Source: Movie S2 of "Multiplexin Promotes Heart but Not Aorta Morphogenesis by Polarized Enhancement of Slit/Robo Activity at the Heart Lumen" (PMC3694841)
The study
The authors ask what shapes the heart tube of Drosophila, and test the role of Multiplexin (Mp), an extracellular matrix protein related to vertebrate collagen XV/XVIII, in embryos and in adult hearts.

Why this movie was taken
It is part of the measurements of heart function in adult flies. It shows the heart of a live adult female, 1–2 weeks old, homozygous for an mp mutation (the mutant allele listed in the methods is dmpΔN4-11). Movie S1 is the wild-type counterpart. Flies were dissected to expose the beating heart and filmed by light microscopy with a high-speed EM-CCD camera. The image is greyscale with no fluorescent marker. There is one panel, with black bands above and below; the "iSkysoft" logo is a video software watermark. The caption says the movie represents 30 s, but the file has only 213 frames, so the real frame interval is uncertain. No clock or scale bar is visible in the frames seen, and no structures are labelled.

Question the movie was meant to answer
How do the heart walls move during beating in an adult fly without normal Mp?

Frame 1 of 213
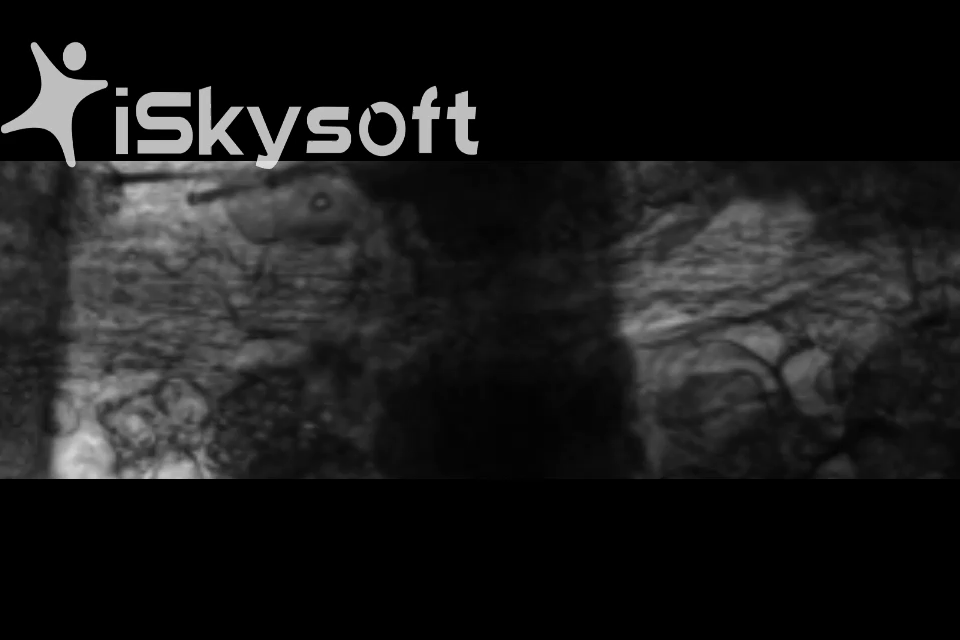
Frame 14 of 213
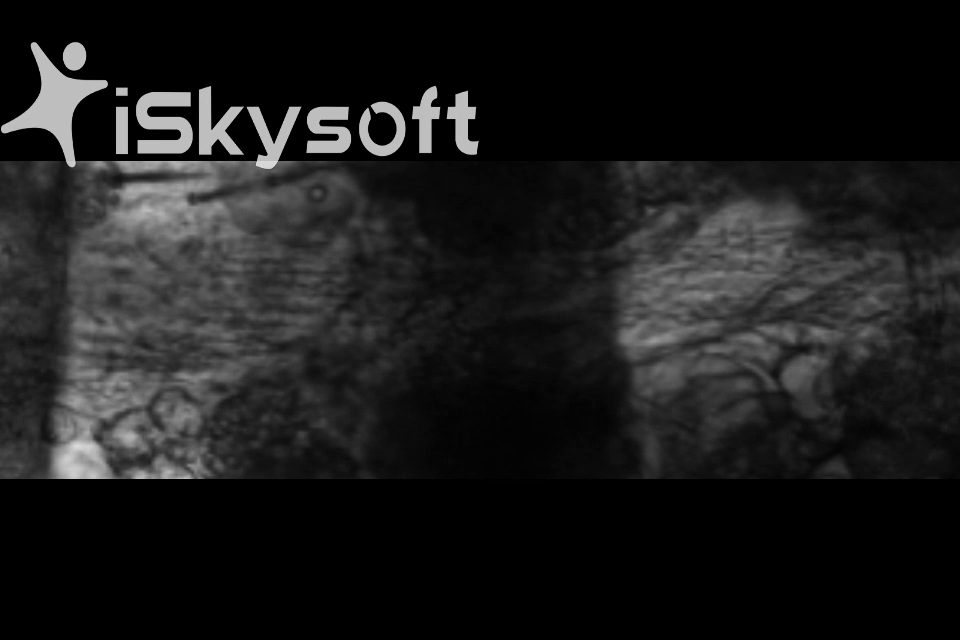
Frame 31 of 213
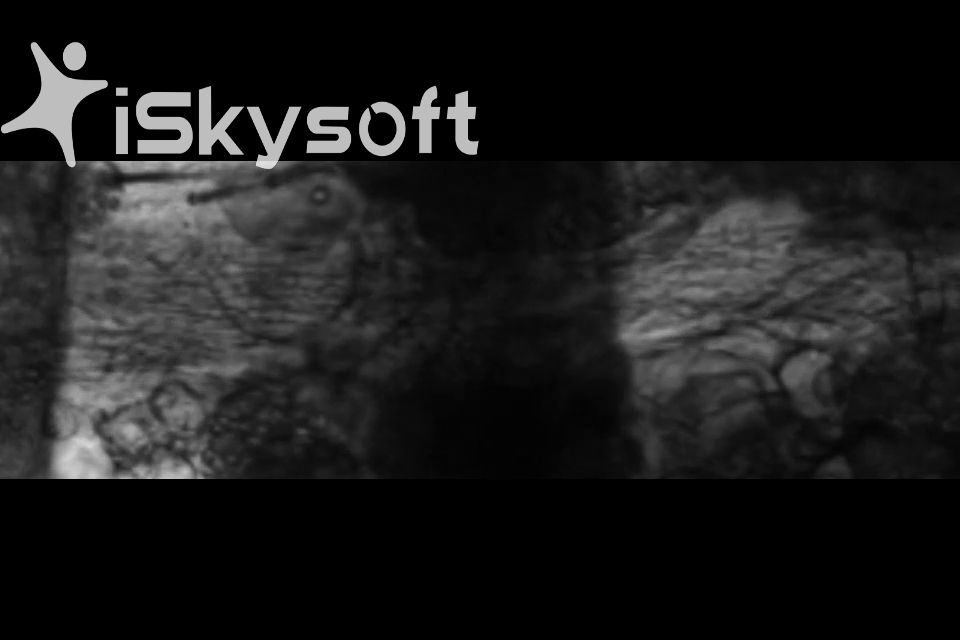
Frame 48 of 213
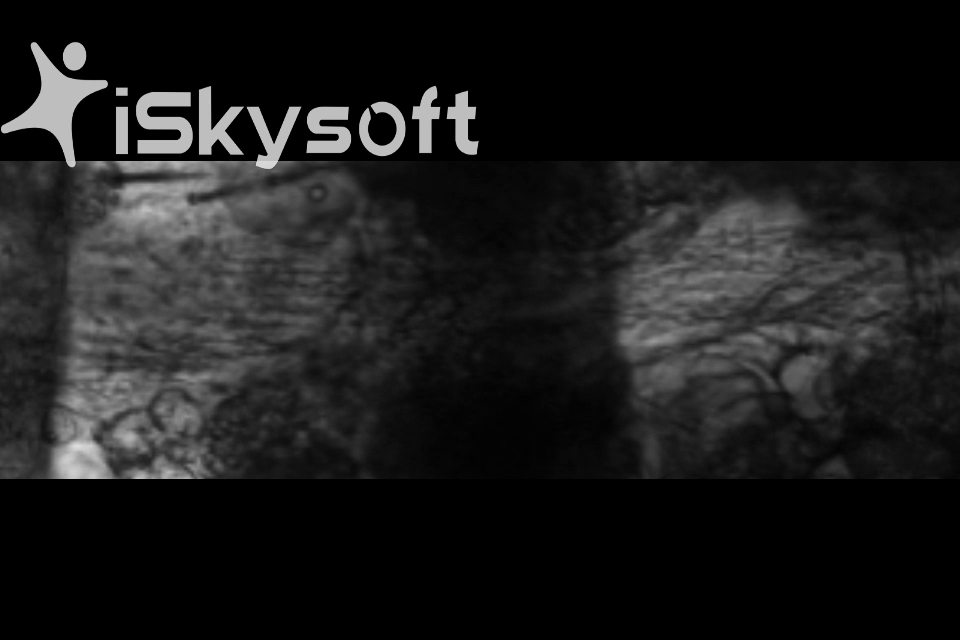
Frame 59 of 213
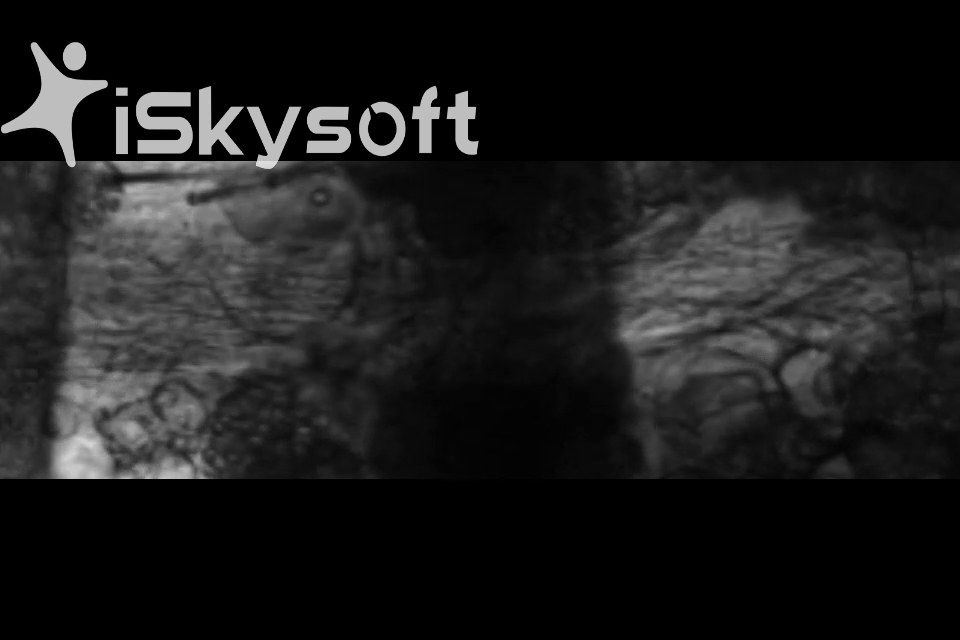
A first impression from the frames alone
A long curved boundary appears after each contraction, outlines a patch of wall, then vanishes in place. Seen: a short deep line during contraction (25, 55, 110, 164) becomes a long curve crossing much of the tube during refilling (31, 59, 87, 114, 142, 169, 196). It is gone at rest (19, 43, 76, 128, 182, 213), while longitudinal fibres cross its former place. With the facing arc near the far end of the nephrocyte it gives a bowl-like outline. The fibres inside look darker and more regularly striped, and this difference persists faintly at rest. Inference: the curve could be the margin of an internal valve or ostial lip, a cell-cell boundary that folds when slack, or one muscle layer briefly separating from another. Weak adhesion between layers is conceivable in a matrix mutant, but nothing here shows it.

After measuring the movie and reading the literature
A heart-wall outline flickers with every beat
In one mutant fly heart a curved line bordering a patch of wall darkened in all 7 complete beats, outlasted the contraction and then faded in place; it is most likely ordinary border anatomy, because the one normal heart filmed shows a related but shorter-lived line, though its exact identity and why it lingers are untested.

The decisive test cannot be run here: there is no focal series, no membrane label and no second mutant heart. What follows concerns one mutant and one wild-type animal.

The border is real. A dark limb below the lateral notch rises in 7 of 7 complete beats to nearly three times its resting contrast, while neighbouring control segments show no comparable change. With a facing arc it outlines a bowl-shaped patch of lengthwise fibres.

Parts of the first description need narrowing. The limb is clearly present one frame after onset in 7 of 7 beats, so it does not wait for contraction to end. The facing arc stays dark at rest, and the patch is equally dark at every phase tested.

The limb stands still at nearly full contrast until about frame +11 and fades over two or three frames. In the same window the left chamber shows a second small change in 7 of 7 beats; the right chamber shows no rise above 0.1. Fibres in the patch do not slide in-plane then. A standing border that unfolds or leaves focus late in filling would explain this.

Three measurements speak against the simplest version. During contraction the line is weak at larger flank displacements than those at which it is full during release, so wall position alone does not set its visibility; a blended onset frame could exaggerate this. Patch sharpness falls gradually, not in a step. Line width does not clearly show defocus. Folding, focus and independent movement of a valve-like cell therefore remain unseparated.

The wild-type heart has a notch with a transverse line that darkens in 12 of 12 beats and is lost when the tube is wide. That argues that such borders need no loss of Mp, but the match is in kind only: the line is straighter and lasts 4-6 frames in 11 of 11 measured beats, against 11-12 in the mutant, while whole-field contraction lasts 6-7 frames in both. Segment, focus and rate differ, so this is no genotype effect.

Ostia and three valve pairs are known adult structures. The nearest paper opened describes larval valve cells round in diastole and elongated in systole, which does not simply fit an outline lost in later diastole. Separation of ventral muscle is conceivable because Mp lies at that contact, but no gap is seen.

The source passages, Figure 6 and Figure S1 show no such border. I judge this probably ordinary anatomy, of low interest.

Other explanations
1. Intracardiac valve cell changing shape (about 25%, inside the 70%). For: bowl outline about 130 x 100 px; valve pairs divide the adult heart (PMC13156796); late fading with hysteresis suits a flap or cell moving on its own schedule. Against: valve cells are described as round in diastole and elongated in systole (PMC11925464), yet the left limb is lost in later diastole; no cell body seen.
2. Ostial lip or ostial-cell margin (about 28%, inside the 70%). For: V notch in the lateral wall, notches on both walls in wild type. Against: no slit or inflow seen.
3. Cell junction or wall fold (about 17%, inside the 70%). For: visible when narrow or part-filled. Against: full contrast and fixed position to +11, well after most re-expansion.
4. Ventral longitudinal muscle slipping or separating because Mp is absent (about 8%). For: Mp is found at that contact; border persists late. Against: present from contraction onset; related line in wild type; no gap seen. Needs a focal series; not run.
5. Overlying pericardial or other tissue (about 19%). Neither supported nor excluded.
6. Video artefact (about 3%). Against: 7/7 beats, 27-29 frame spacing, absent in control segments; periodic blips about every 25 frames do not follow the beat.

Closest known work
Nearest opened: PMC11925464 (passages). Larval valve cells round up in diastole and elongate in systole. Same: a beat-locked shape change within the heart. Differs: larval, labelled, opposite to a simple reading of this outline.
PMC13156796 (opened, passages): three valve pairs in the adult heart, spherical in diastole, flattened in systole. Differs: does not describe this outline.
PMC5044875 (opened, passages): ostia, valves in A2-A4, ventral longitudinal fibres; anatomy only.
PMC10130661 (opened, passages): ostia and aortic valve; anatomy only.
PMC10074075 (opened, method passages only): Mp, miR-1 and dilated cardiomyopathy with similar 30 s films analysed by diameters and M-mode.
Not available: PMC4857614 (Wnt4 and ostia), PMC2014791 (adult valve formation). Meyer et al. 2023 on adult cardiac valves, cited in PMC11925464, was not found by search and may describe such motion.
Left as new: only the timing of this one border in one mutant heart (late, stepwise fading).

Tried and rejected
Control segments at +/-60 px: no comparable darkening. A mirrored segment was not a clean negative (rest minimum -0.159), so it is not used. 'Only after contraction' rejected. Beat change in patch darkness: none. Simple wall-position control of visibility: not supported, because of hysteresis, with the blended-onset-frame caveat. Defocus by line width: inconclusive. Codec blips near frames 51, 76, 101, 126, 151, 176, 201 do not follow the beat; the region used for that check is itself not static, so it is weak. Second late step in wild type: none clear in left tube or patch, but a small residual shift in the right tube (-0.65 px at +7) and frame jitter make the negative weak. An earlier threshold comparison (12-13 versus 5-8 frames) used different thresholds and its wall signal was cut at 0.6 of maximum; a check repeats both at half amplitude. Searches found no report of layer separation.

